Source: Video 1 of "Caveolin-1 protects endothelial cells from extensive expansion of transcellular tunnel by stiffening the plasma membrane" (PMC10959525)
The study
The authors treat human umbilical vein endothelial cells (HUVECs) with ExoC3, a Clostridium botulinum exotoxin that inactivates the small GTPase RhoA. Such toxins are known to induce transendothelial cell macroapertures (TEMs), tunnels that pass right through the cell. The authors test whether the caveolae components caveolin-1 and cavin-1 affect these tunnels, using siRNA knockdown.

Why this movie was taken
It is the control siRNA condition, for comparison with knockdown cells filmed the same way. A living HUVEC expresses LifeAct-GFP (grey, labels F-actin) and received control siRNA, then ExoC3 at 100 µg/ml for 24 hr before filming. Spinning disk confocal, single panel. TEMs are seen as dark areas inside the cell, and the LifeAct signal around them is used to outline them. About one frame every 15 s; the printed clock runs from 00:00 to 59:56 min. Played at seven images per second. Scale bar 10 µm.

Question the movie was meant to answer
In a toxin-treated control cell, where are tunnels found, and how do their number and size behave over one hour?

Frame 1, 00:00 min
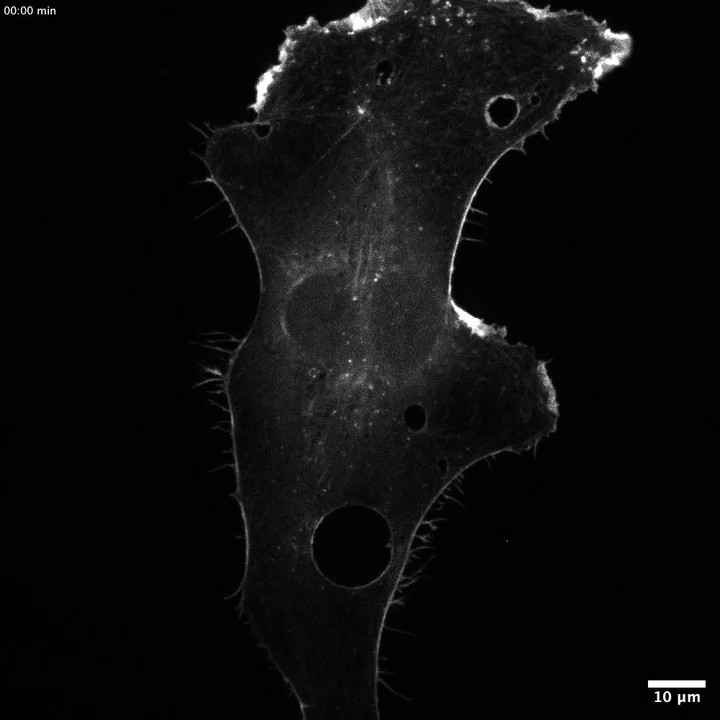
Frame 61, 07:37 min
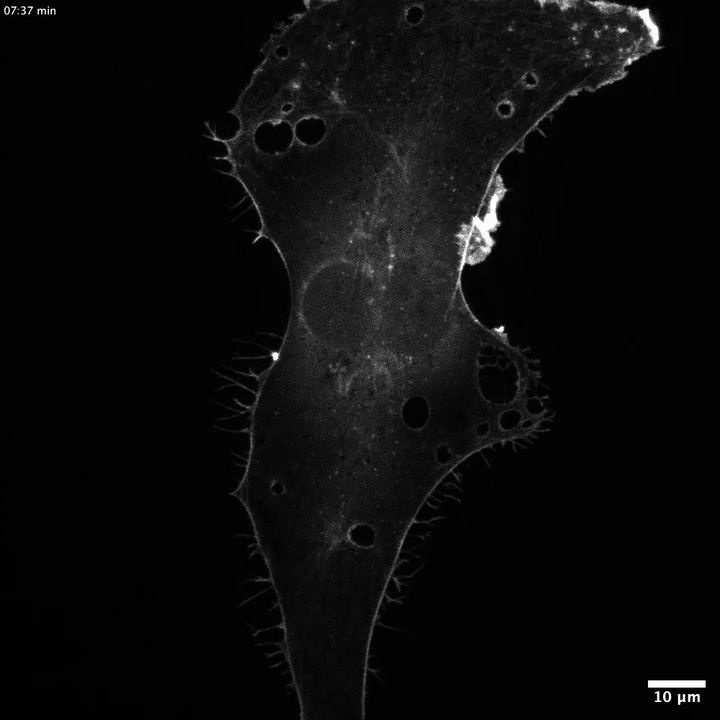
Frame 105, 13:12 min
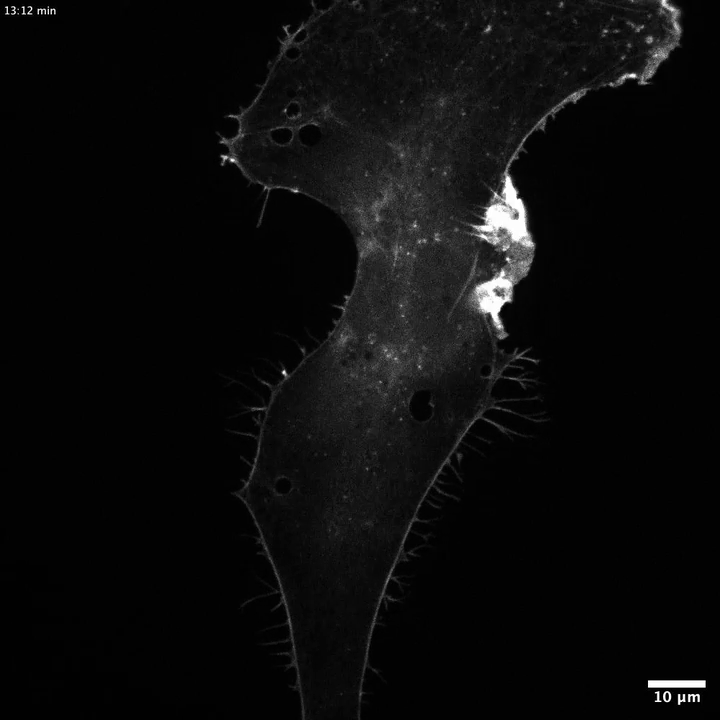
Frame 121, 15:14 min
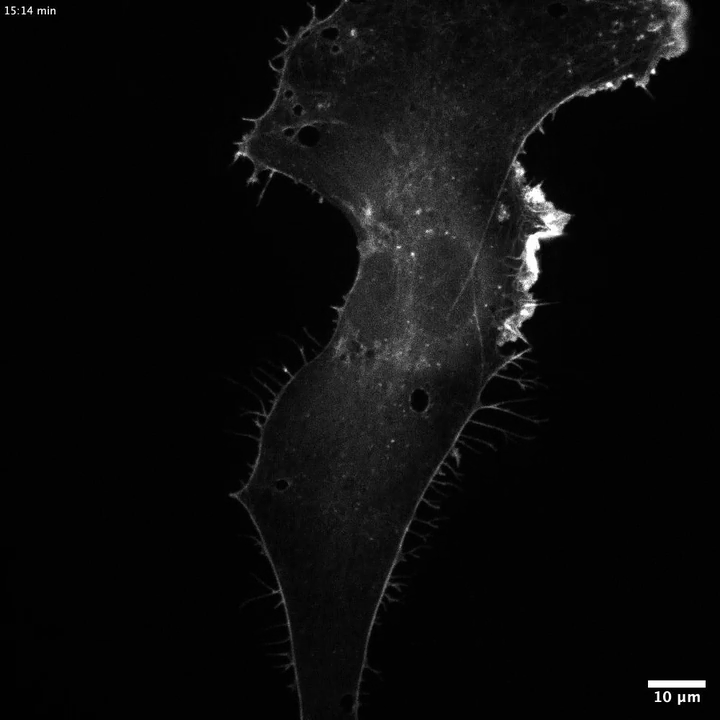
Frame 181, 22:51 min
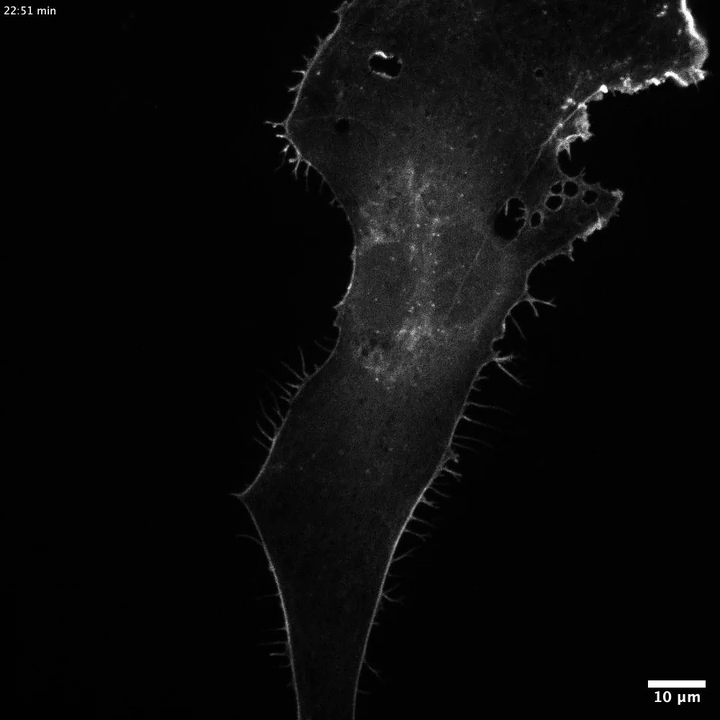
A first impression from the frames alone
Perforation recurs as a stage between loss of ruffle actin and retraction of a lobe. Three regions pass through a similar order. The side lobe has a weak lamellipodium at 00:00, perforates from about 01:00 and is drawn into long retraction fibres by 13:12. The next protrusion ruffles, loses its actin, carries a row of tunnels by 22:51 and then withdraws into scallops and fibres by about 31:00. The lower sheet ruffles from 24:38, holds several tunnels after 45:00, loses its ruffle by 52:19 and retracts by 59:26. Tunnels may therefore mark or help the dismantling of old lamella, rather than being random defects. The notes treat each episode separately.

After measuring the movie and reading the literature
Tunnels precede lobe retraction but predict little
In one toxin-treated endothelial cell, three thin lobes were pierced by tunnels before they shrank, but in two of the three the holes opened before the bright edge was lost, other regions retracted without holes, and edges near holes were not measurably more likely to retract once edge actin, shape and earlier motion were matched.

A cell whose RhoA is disabled spreads thin, and holes open straight through it. The first reader saw three lobes of one control cell pierced before withdrawing, and proposed that perforation is a stage in dismantling old lamella.

What could not be tested comes first: nothing here perturbs a tunnel, sheet height is not measured, and there is one control cell. Cause and mechanism are untested.

What is seen: in 3 of 3 lobes, tunnels, ruffle loss and withdrawal come together. The stated order fits 1 of 3. The side lobe has a weak ruffle, is pierced from 1-2 min and collapses at 11-13 min. In the protrusion beside the nucleus the first tunnel opens at 15-16 min, at the ruffle's peak and before maximal area. In the lower sheet a small tunnel opens during advance at 37 min and the largest at 45.5 min, with half the peak ruffle left and area growing until 48 min.

Do tunnels foretell retraction? Unadjusted, edges within 8 µm of a tunnel moved -0.59 µm in five minutes, others +0.69. But tunnels are rare behind bright ruffles, which advance. After matching 353 edge points on actin, shape and earlier motion, the chance of retracting is unchanged (+0.012, CI -0.081 to 0.107). Thirty openings matched on edge actin show no excess at 4 or 8 minutes and 0.43 against 0.31 at 12. Against my reading, net displacement near tunnels stays lower, by 0.65 µm (CI -1.15 to -0.09) here and by 0.18 µm in the caveolin-1 knockdown, though not in the cavin-1 knockdown; here it disappears when the second lobe is left out. Protruding edges near tunnels also fared worse (-1.81 against -0.11). So edges near tunnels advance less; that they retract more is not shown.

The reader's refuting cases exist. The left flank swept in 14 µm with the nearest tunnel at least 16.7 µm away, and the lowest tail narrowed from 19 to 4 µm with none nearby. The upper-right lamella was pierced on and off for 25 minutes and kept ruffling.

The simplest account is a shared cause. The paper says tunnels open at the periphery where the cell is lowest, and Figure 4A maps this without time. Edges about to gain a tunnel had recently advanced 2.15 µm against 0.46 elsewhere, which suggests fresh lamella, although a cruder count of 44 openings found prior retreat commoner than advance. New lamella is also what later retracts. The nearest opened papers, PMC10959525 and PMC5490010, do not relate tunnels to lobe fate in the passages read. What is left as new is timing in three lobes of one cell.

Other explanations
Tunnels mark a lamella that has stopped advancing, without causing it: 23%. For: matched displacement deficit in the main movie and Video 2; edge actin falls after opening, 24.5 to 11.2 over 12 min, vs 24.6 to 14.4 in controls. Against: Video 3 null; the main-movie deficit vanishes without lobe 2; lobe 2 and 3 openings at peak ruffle or during advance.
Tunnels help dismantle lobes (first reader): 12%. For: lobe 1 collapses along a riddled rim with fibres between holes; 12-min excess 0.43 vs 0.31 (28 events, underpowered). Against: no excess retraction after matching; two tunnel-free retractions; lobe-1 tunnel area was already falling before its fast collapse at 11-13 min.
Artefact (drift, bleaching, focus, display): 5%. Mean level steady at 10.2-11.4; holes have actin rims and persist for minutes. Ruffle actin is clipped, so ruffle area was used.

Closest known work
Nearest opened: PMC10959525 (source, passages): same movie; peripheral, low-height nucleation reported; tunnels not related to edge motion. PMC5490010 (passages opened): same ExoC3 HUVEC system; holes widen under membrane tension from spreading and close by lamellipodia-like waves; lobe retraction not treated in the passages found. PMC4766498 (abstract in search only): edge protrusion-retraction cycles are ordinary in fibroblasts; no tunnels. Searches on lamella holes and retraction gave nothing nearer. Boyer 2006 and Maddugoda 2011, cited by the source, did not come up and were not read. Left as new: only the timing of openings relative to ruffle and area in 3 lobes of one cell, and the small displacement deficit.

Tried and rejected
Fixed-threshold mask missed rimmed tunnels; fill-hole contrast without rim test took dim sheet as tunnels; the final mask still takes an occasional dim patch or filopodial gap. Video 3's first statistic (tunnel 0.05 vs none 2.03 µm; 96% of retracting points near tunnels) was set aside: a body-mask failure and the giant-tunnel corner, where a strand bounding one giant tunnel is lost over about 30 min, caused it; gone after cleaning. That corner is a real tunnel-linked retraction, excluded as a different event. Video 2: 69% of points retracting >2 µm had a tunnel nearby in the prior 5 min vs 49% of all edge (main 39% vs 34%); before cleaning and unmatched, and the matched test gives no clear excess. Video 2's mask flickers at its dim bottom edge; points moving over 12 µm were dropped.

